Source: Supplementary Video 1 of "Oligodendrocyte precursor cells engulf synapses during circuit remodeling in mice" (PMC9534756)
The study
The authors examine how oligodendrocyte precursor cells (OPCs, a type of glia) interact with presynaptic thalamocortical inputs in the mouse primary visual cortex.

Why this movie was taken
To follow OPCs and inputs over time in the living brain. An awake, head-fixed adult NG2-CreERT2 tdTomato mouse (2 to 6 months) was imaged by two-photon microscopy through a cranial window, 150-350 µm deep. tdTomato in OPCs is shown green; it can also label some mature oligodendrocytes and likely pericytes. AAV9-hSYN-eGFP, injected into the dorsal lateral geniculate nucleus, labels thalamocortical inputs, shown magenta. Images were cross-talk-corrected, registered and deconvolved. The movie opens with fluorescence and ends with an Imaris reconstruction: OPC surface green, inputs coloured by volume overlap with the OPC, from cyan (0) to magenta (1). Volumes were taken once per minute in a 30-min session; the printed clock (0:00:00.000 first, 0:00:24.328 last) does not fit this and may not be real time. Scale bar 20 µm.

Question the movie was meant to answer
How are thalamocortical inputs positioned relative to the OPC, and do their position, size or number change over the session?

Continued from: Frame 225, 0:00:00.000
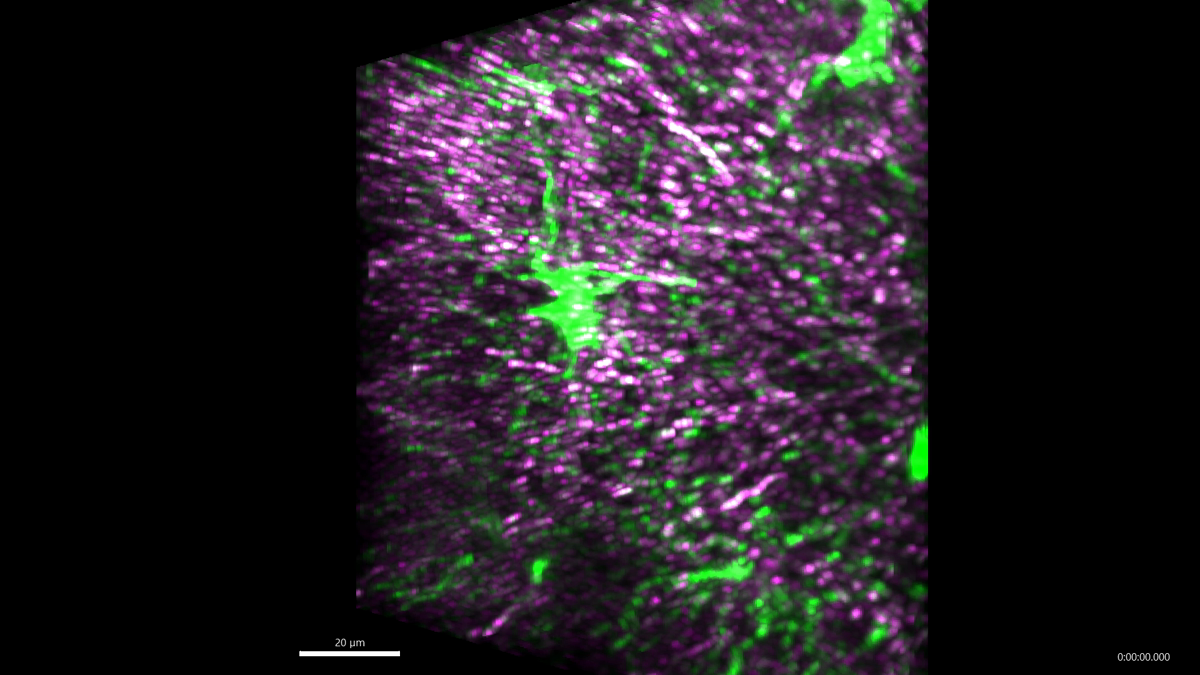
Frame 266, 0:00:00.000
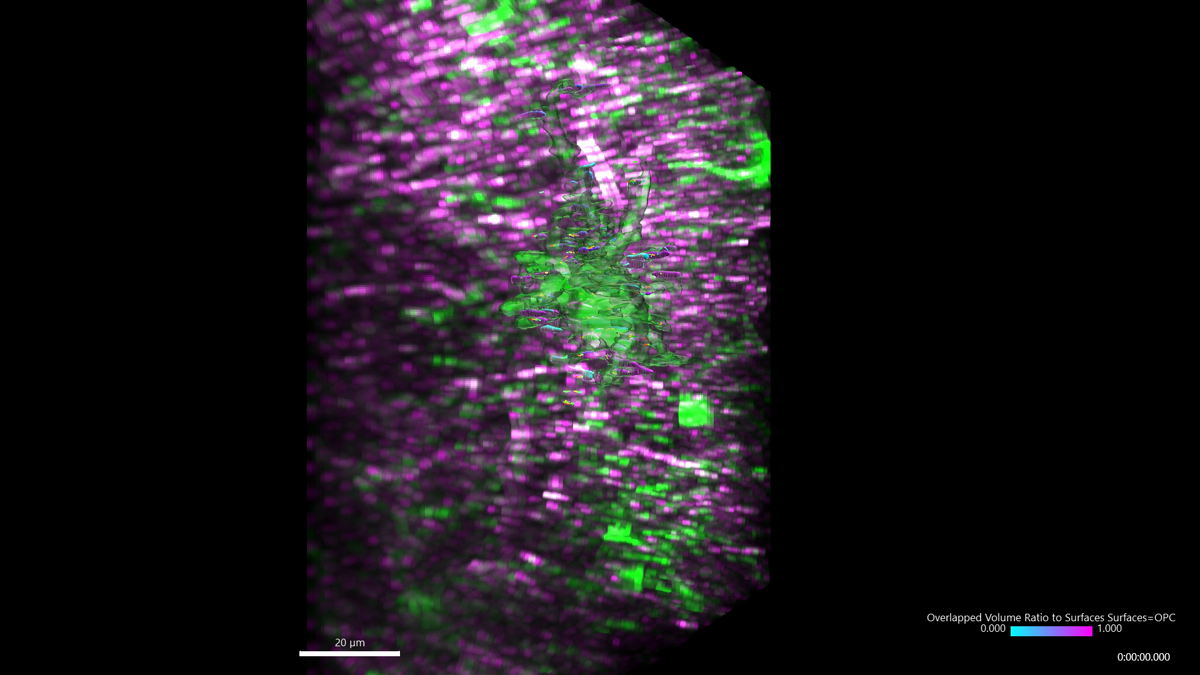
The OPC and its inputs still show no biological change, because the clock stays at zero. What is new is the reconstruction, which separates the cell from its surroundings. As the volume passes face-on, the OPC's traced surface shows many fine, crooked branches around the soma that the bright fluorescence view barely revealed, so the cell has far more membrane among the boutons than its few main processes suggested.

Only inputs near this cell are now outlined and scored. Some overlap it little, as expected beside or against the membrane, while others score intermediate to high, placing part or much of their volume within the traced surface. Many lie along fine branches and the soma's edges, with fewer evident across the central soma. This makes the processes strong candidate sites of contact or internalisation, and weakens my emphasis on the lower soma. Axial blur and surface thresholds can inflate overlap, so engulfment remains probable at best, and this single volume cannot show uptake happening.

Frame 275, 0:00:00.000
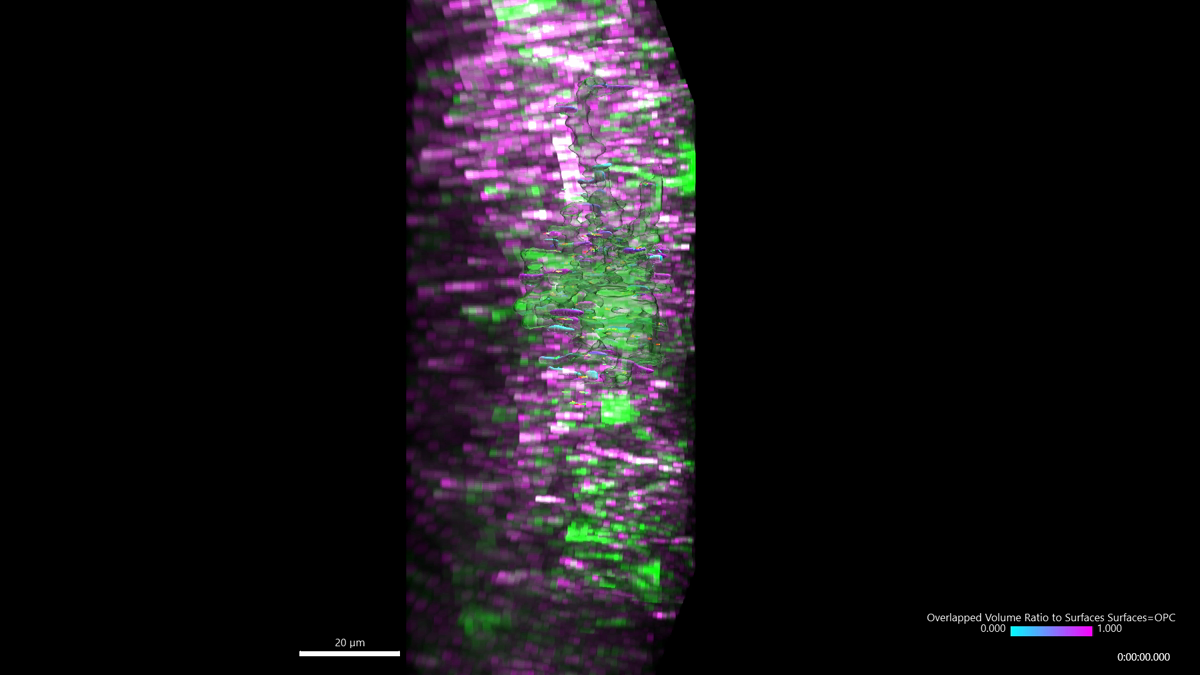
The OPC and its thalamocortical inputs still show no biological change; the clock stays at zero and the reconstructed volume turns toward side-on. The scored inputs surround the OPC through its depth, not just in one plane. Low- and high-overlap inputs are intermingled along the soma's flanks, both its poles and the branch bases, so one cell probably has inputs beside it, against it and partly within its traced surface. Most appear as slivers drawn out along the depth axis, which probably reflects axial blur and makes intermediate scores the least secure.

A bright, thick eGFP-filled axon starts on one side of the OPC's upper branch, crosses behind its outline and emerges on the other side. The two therefore occupy different depths, at least where they crossed, and the crossing was not engulfment. A neighbouring tdTomato-positive process likewise sweeps across an OPC side branch, so their apparent meeting is not good evidence of contact between the cells.

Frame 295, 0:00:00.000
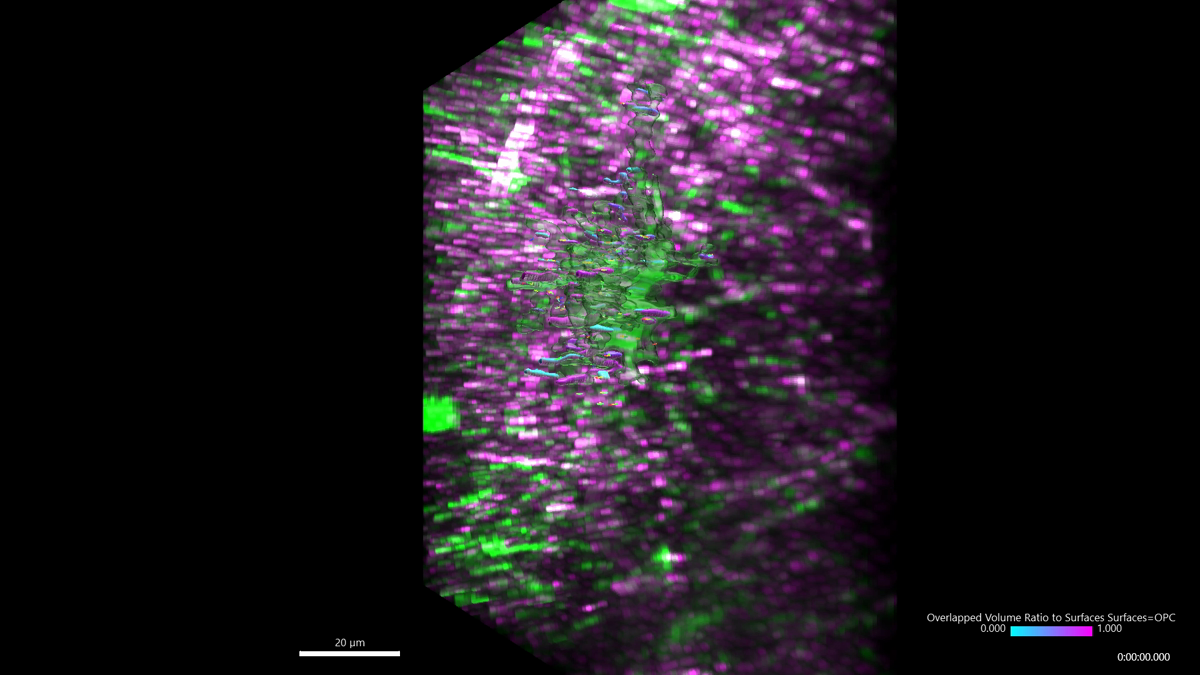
The OPC and its thalamocortical inputs show no biological change, because the clock stays at zero and the reconstructed volume passes side-on and opens toward the opposite oblique view. Individual scored inputs can now be compared across angles. A high-overlap input near the lower soma shifts from one flank to the other but never leaves the OPC's traced outline, as expected if much of its volume lies within the cell or against its membrane. Low-overlap inputs by the lower pole remain outside the main soma, fitting boutons that merely lie nearby. Both positions therefore probably coexist on one cell, although depth blur still prevents proof of internalisation.

The thick eGFP-filled axon now runs well clear of the OPC's upper branch, confirming that they occupy different places. A tdTomato-positive process instead appears to meet that axon, but the two were well apart near side-on, so this is probably alignment. The OPC's soma borders the sparser axon region, while much of its branched surface extends into denser inputs.

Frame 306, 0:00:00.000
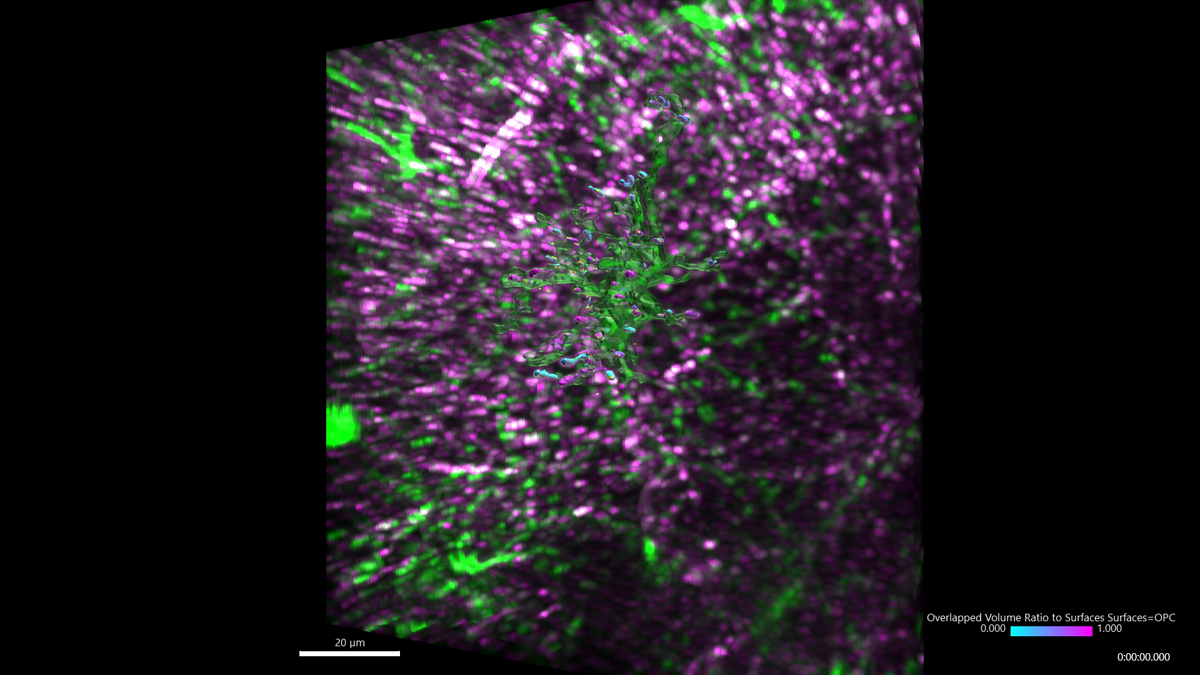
The OPC and its thalamocortical inputs still show no biological change: the clock stays at zero and the volume turns back toward face-on. As depth leaves the view, the OPC's seemingly sheet-like flank opens into separate, crooked branches with gaps between them, so its broad side-on bulk was mostly overlapping processes and axial blur.

Scored inputs shorten into compact spots that can be matched to individual branches. Some sit at the far end of the long upper branch, well away from the soma, and high-overlap ones lie near side-branch tips. A few also remain over the central soma. Low-overlap inputs gather by the lower branches and along the upper one, probably as neighbours or surface contacts. The OPC may therefore meet, and perhaps take up, inputs across its whole arbor, although thin branches are where blur most easily inflates overlap.

The tdTomato-positive process now separates clearly from the thick eGFP-filled axon, confirming that their apparent meeting was alignment.

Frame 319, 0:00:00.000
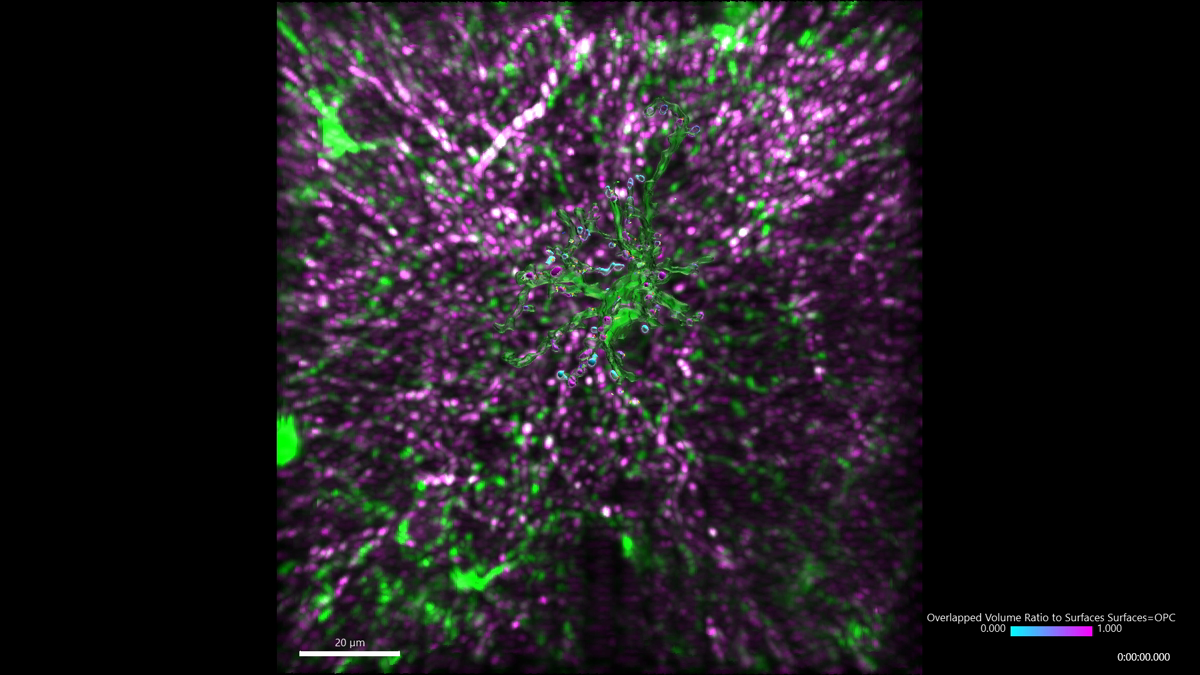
The OPC and its thalamocortical inputs still show no biological change: the clock stays at zero while the reconstruction settles close to face-on. The OPC's arbor is now at its clearest, with a long crooked lower side process separating from the soma and the far end of the upper branch opening into a hook that carries several scored inputs.

Most scored inputs round up into bouton-sized spots as depth leaves the view, so their slender side-on shapes were largely axial blur. One low-overlap input between the soma and side branches instead stays long and wavy. It is probably a stretch of axon, or several boutons merged by the segmentation, passing between OPC processes. A compact high-overlap input nearby sits on a side branch and is a better candidate for contact or internalisation.

Few inputs are outlined over the smooth lower soma, which further favours the processes as the main meeting places. Partial overlap still cannot separate engulfed material from boutons pressed against thin branches.

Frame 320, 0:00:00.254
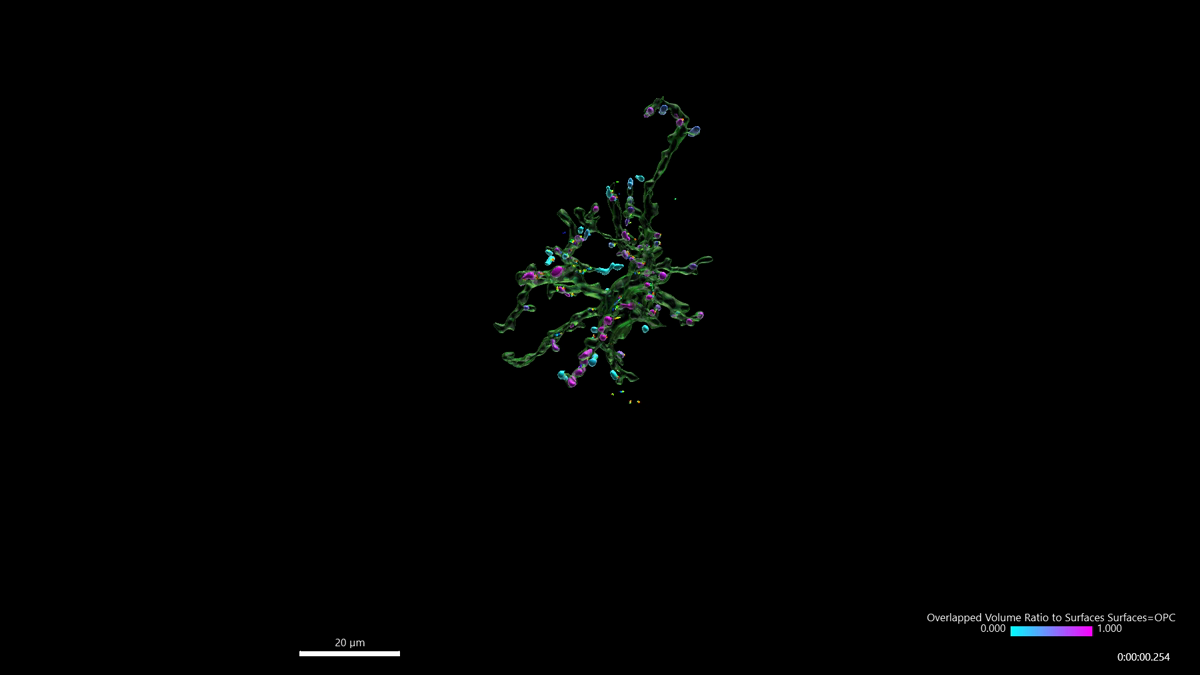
The OPC and its scored inputs show no clear biological change as the clock begins to advance: its branch pattern and recognisable inputs match those at zero. The fluorescence has been removed, so inputs that look more solid or numerous have not grown or newly arrived.

What becomes clearer is where overlap is greatest. Two high-overlap inputs, roughly 2 µm long, sit in the thick side branch, and a chain of others leads from the lower soma toward a process tip, with low-overlap inputs immediately beside it. Such close neighbours scoring so differently suggest local differences in contact or uptake, although the chain could also be boutons on one axon following a thin OPC process.

Several high-overlap inputs also lie at the soma's edge and branch bases, previously hard to see against bright tdTomato, so my contrast between processes and soma was too strong. Scores still cannot prove engulfment.

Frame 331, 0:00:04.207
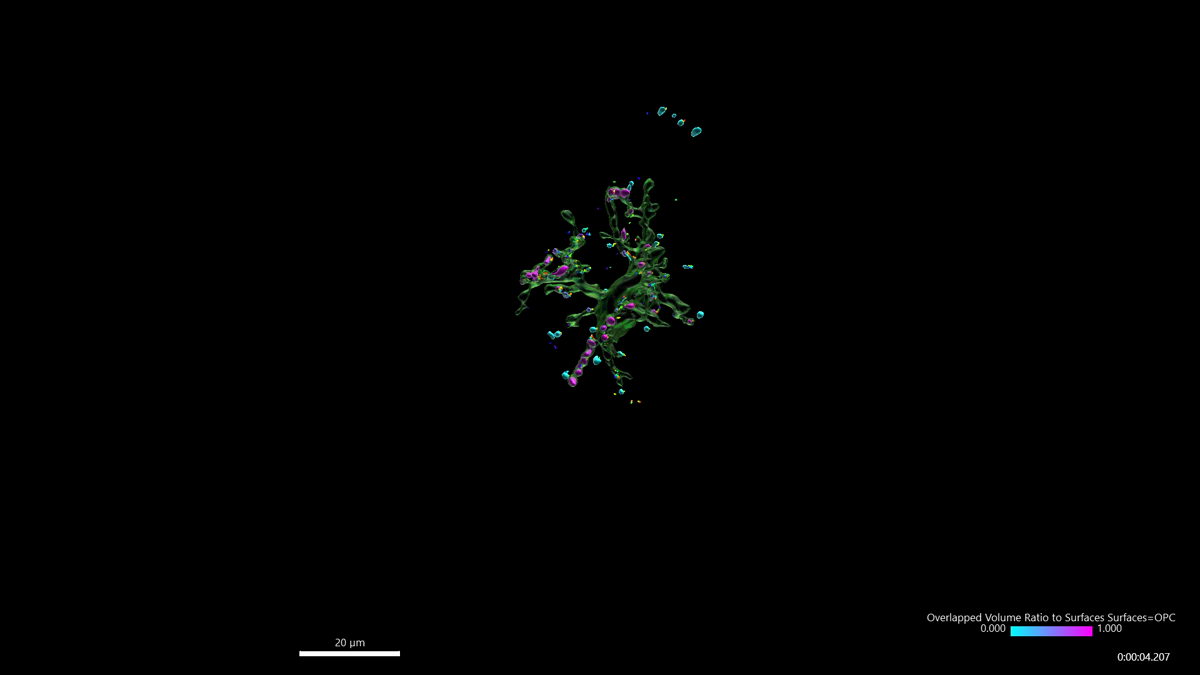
The OPC keeps its soma and thick branch bases, while its traced outer arbor changes abruptly. The long upper branch loses its hooked end by the second volume, then about 15 µm more vanishes from one volume to the next, probably about a minute apart. The lower side process disappears, partly returns and is lost again. True retraction over a few minutes is possible for fine tips, but losses this large and reversible more likely reflect dim, thin processes falling below the tracing threshold or shifting in depth. In the fluorescence of these same volumes, fine tdTomato processes across the whole field also dimmed, which supports the tracing explanation.

Several thalamocortical inputs by the lost upper branch stay near their original places but now score near zero, so the surface around them changed more than they did. The chain below the soma drops to intermediate overlap, largely disappears, then returns with high overlap. This weakens my suggestion that its scores show local uptake. High-overlap inputs in the thick side branch recur throughout, making them stronger candidates for lasting contact or internalisation.

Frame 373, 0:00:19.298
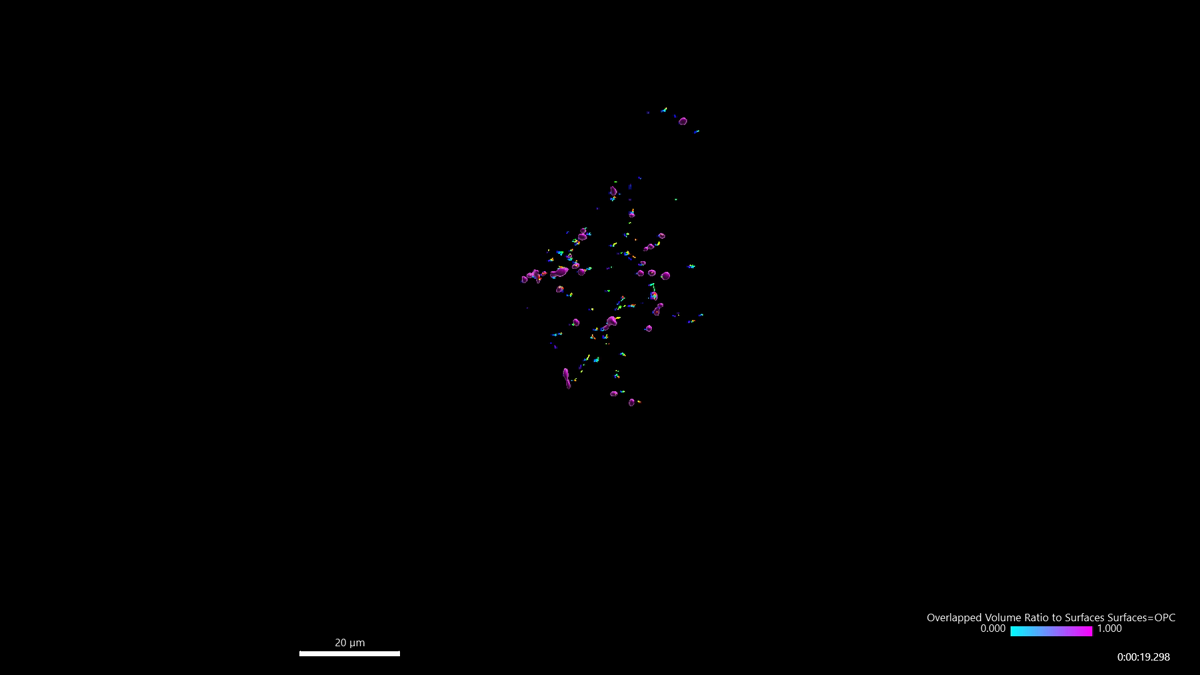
The OPC keeps its soma and thick branches through most of this interval, while its traced arbor loses fine branches and never regains its starting extent. In the fluorescence of the same volumes tdTomato dims in parallel across all cells, so fading or depth shifts explain this better than withdrawal. In the volume at 0:00:19.298 the OPC surface disappears altogether. This is not cell death or sudden mass uptake: inputs remain in a familiar arrangement, and even one on the distant upper axon now shows the high-overlap marking. This is the volume in which the fluorescence showed soma and neighbours filling out together, so tracing may have failed there; the scores are not reliable evidence of engulfment.

Before that, the chain below the soma falls to near-zero overlap, fragments, and returns in the same place to swing between intermediate, near-zero and high scores from one volume to the next. It scores high mainly when a thin OPC process is traced along it and near zero when that process is missing. It is therefore probably an axon beside the OPC, met or merely overlapped by a fine process. High-overlap inputs in the side branch mostly recur. Their brief loss near 0:00:08 coincides with the other depth-shifted volume, so they remain the better candidates for lasting contact or internalisation.

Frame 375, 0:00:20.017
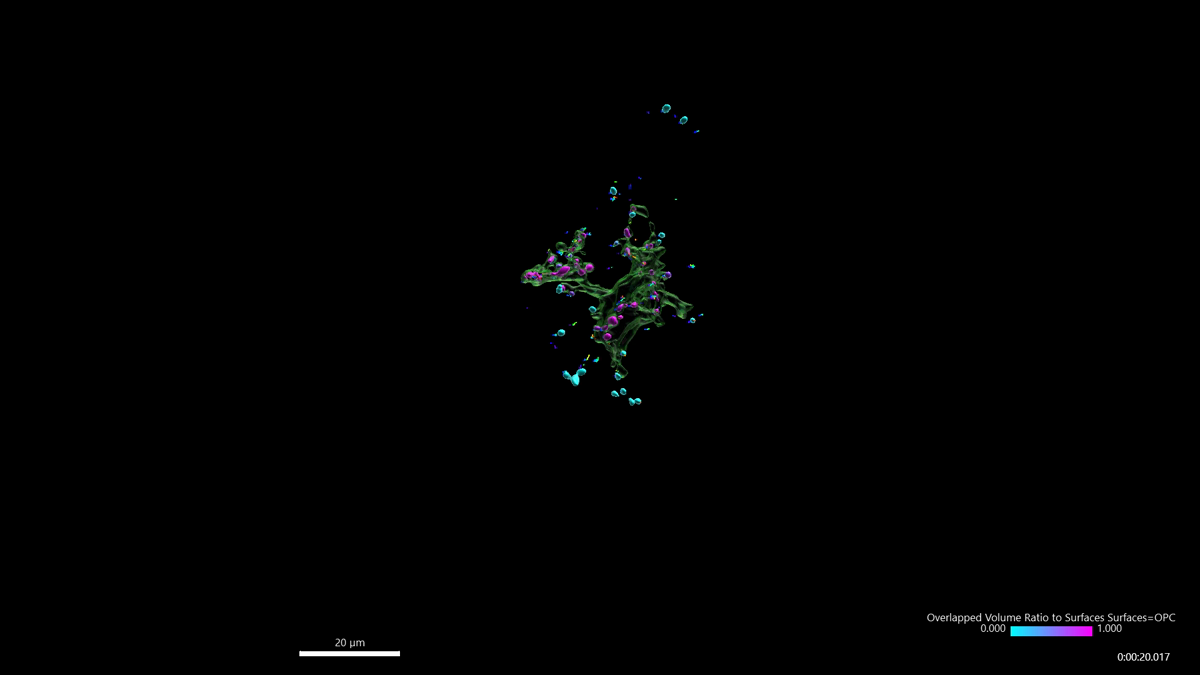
The OPC is still present: its soma, thick side branch and lower processes return to their familiar places, so the surface was only missing from the display. The uniform high-overlap marking goes with that gap, since the distant upper-axon inputs score near zero again and now lie well beyond the shortened upper branch.

The thalamocortical inputs now sort by place. High-overlap inputs fill the thick side branch and line the lower soma, again the best candidates for lasting contact or internalisation. The cluster below the side branch scores near zero with no OPC process reaching it, supporting a neighbouring axon. More inputs are outlined there and below the lower pole, but given the earlier flicker this is probably variable detection rather than bouton growth.

Tiny streaks keep the same pattern whether or not an input is outlined beside them. They are probably movement tracks, and their shortness suggests that inputs shift little, though tracks may break when detection fails.

